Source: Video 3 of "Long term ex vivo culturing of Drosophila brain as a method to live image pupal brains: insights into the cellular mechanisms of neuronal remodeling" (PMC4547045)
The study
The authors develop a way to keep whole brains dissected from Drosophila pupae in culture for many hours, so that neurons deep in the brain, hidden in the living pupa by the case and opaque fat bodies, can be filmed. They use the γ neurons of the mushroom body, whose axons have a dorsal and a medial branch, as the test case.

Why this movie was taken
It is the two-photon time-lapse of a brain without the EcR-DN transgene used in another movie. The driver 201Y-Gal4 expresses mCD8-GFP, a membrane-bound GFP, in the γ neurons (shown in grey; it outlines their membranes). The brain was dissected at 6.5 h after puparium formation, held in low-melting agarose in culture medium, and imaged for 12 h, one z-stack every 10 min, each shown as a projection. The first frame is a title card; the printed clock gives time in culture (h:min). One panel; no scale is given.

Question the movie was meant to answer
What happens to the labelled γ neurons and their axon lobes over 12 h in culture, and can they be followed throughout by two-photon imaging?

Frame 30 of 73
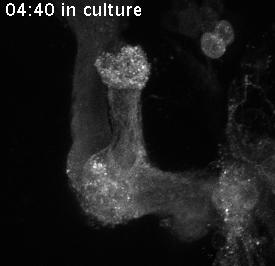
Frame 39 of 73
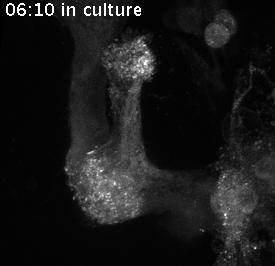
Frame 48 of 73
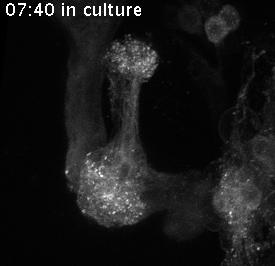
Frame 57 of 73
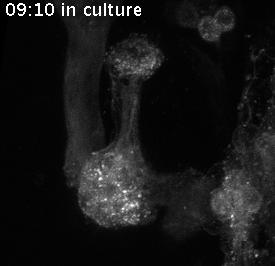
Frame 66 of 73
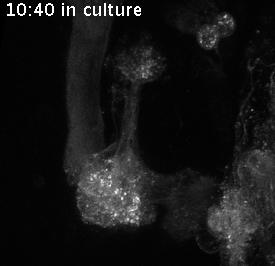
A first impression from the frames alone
The dorsal shaft thins hours before the terminal cap shrinks. Seen: the shaft loosens by 4:40 and is a web plus a narrow bundle by 6:10, while the cap keeps nearly its full outline to 7:40 and shrinks mainly by 10:40. My notes report the same order in Movie 2. Inference: axons may break along the shaft first and leave stranded terminals. Alternatively, terminals may simply hold more membrane and take longer to clear. Shaft stretching in projection exaggerates the early thinning.

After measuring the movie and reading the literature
Pruned axon stalks fade before their tips
When fly memory-centre neurons shed their larval branches in cultured brains, the stalk of the branch visibly empties before the cluster at its tip; in this movie most of that lead is the stalk being stretched, but in one other brain the stalk's signal is truly lost about 3.5 hours earlier.

First, the limits. The deciding tests, 3D signal sums and scoring first breaks in many axons beside a glial label, cannot be run on these projections. In the movie where the finding was made, the integrated measurement came out mostly against it.

Gamma neurons of the fly mushroom body discard their larval dorsal and medial branches early in the pupa. In Movie 3 the dorsal shaft becomes a narrow bundle and loose web by 5:20-6:10 beneath a full cap. Its brightness per unit length halves at 4.3 h, against 8.2 h for the cap. But the shaft doubles in length. Summed over that length, its signal halves at 7.7 h, nearly with the cap, and shifting the boxes moves the lag between -1.2 and +1.0 h. Here the lead is mainly stretch and shape.

The visible order occurs in 3 of 3 pruning brains (Movies 2, 3, 5); a lag above 1 h after stretch correction in 2 of 3; and in only 1 of 3, Movie 5, without a saturated cap. Movie 6 is the same brain as Movie 3. In Movie 5 the lag is 2.8-4.3 h. That brain carries CD4-Tomato, so I removed measured red-to-green bleed-through: shaft 6.0 h against cap 9.5 h, medial stalk 5.0 h against medial tip 8.0 h. The EcR-DN brain loses neither part.

Single axons give mixed support. In the one clone opened, one axon is broken at the shaft base with its arbor still present at 9:30. Yet total bright area in shaft and tip falls in parallel until about 5 h before the shaft falls further.

What is seen, then, is an order of visible loss that varies between brains. What is inferred is breakage along the shaft with slower clearance of terminals. Random breaks with slow clearance at the tip, or debris already inside glia, fit as well. Fixed-tissue work reports fragmentation and astrocyte engulfment at the dorsal tip at 6 h (PMC3897647), so the cap should not be called intact.

Much of this is already in the source paper. It says fragmentation starts with a proximal break, at seemingly random nicks, and Figure 6A shows a severed axon with its arbor left. Figure 4 shows the thin shaft and persisting cap. Figure 3 shows tip remnants beyond nearly empty stalks, including in vivo at 24 h, so the end state is not just a culture effect. None of this is plotted in time; the pruning index compares tip with branch point, and the supplement is only a protocol. What remains is modest: the timing, and a warning that a tip-based index may lag loss of the stalk in some brains.

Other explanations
(a) Stretch plus parallel loss everywhere. For: Movie 3 totals; early Movie 7 areas. Against: Movie 5 in both lobes. Leading account of Movie 3; about 20% as the general one.
(b) Breaks at random sites, with slower clearance at the tip because it holds more membrane or debris inside glia. For: bright cap puncta; astrocyte engulfment at the dorsal tip in fixed tissue (PMC3897647); the authors' random nicks. Against: nothing decisive. Cannot be separated from (2) here; about 50%, overlapping the combined account.
(c) Saturation, projection, bleaching or bleed-through. For: maximum projection; Movie 2 cap clipped (28% of box pixels). Against: Movie 5 unsaturated and bleed-corrected; red channel of Movie 6 agrees in direction; EcR-DN negative. About 10%.
(d) The residual narrow bundle is not gamma. Figure 3 marks FasII-positive new alpha/beta axons in the cleared dorsal shaft, but GFP there is faint. It would alter the late remnant, not early loss; about 10%.

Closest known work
Nearest: PMC4547045 (source, opened). Same: proximal break or nicks followed by degeneration of the distal piece; end-state tip remnants pictured. Left as new: only the timing, shaft against tip, with stretch corrected.
PMC3897647 (opened, passages): at 6 h gamma axons largely fragmented at the dorsal tip, few fragments in the peduncle, engulfment at the tip. Compares tip with peduncle, not with dorsal shaft; argues against calling the cap intact.
PMC7988174 (opened, passages): Orion concentrated near an astrocyte at the vertical lobe tip; lobe tips are debris-scoring sites. No shaft/tip time course.
PMC10565233, PMC12864445, PMC12504768 (opened, passages): glial remodelling signals; no such order found in the passages read.
Watts 2003 and Awasaki work on glial engulfment not opened, so absence from print is not established.

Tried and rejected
Movie 6 as a replicate: rejected, same brain as Movie 3. Width or per-length brightness alone as evidence: rejected, the shaft doubles in length. Movie 2's lag at face value (1.3-5 h): rejected, cap clipped. Red-to-green bleed-through as the cause of Movie 5's lag: tested and rejected. Peduncle ramp subtraction: depends on the reference, not relied on. Fixed peduncle patch: jumped as the tissue moved, not used. Movie 7 connected-piece areas: threshold-dependent, weak.

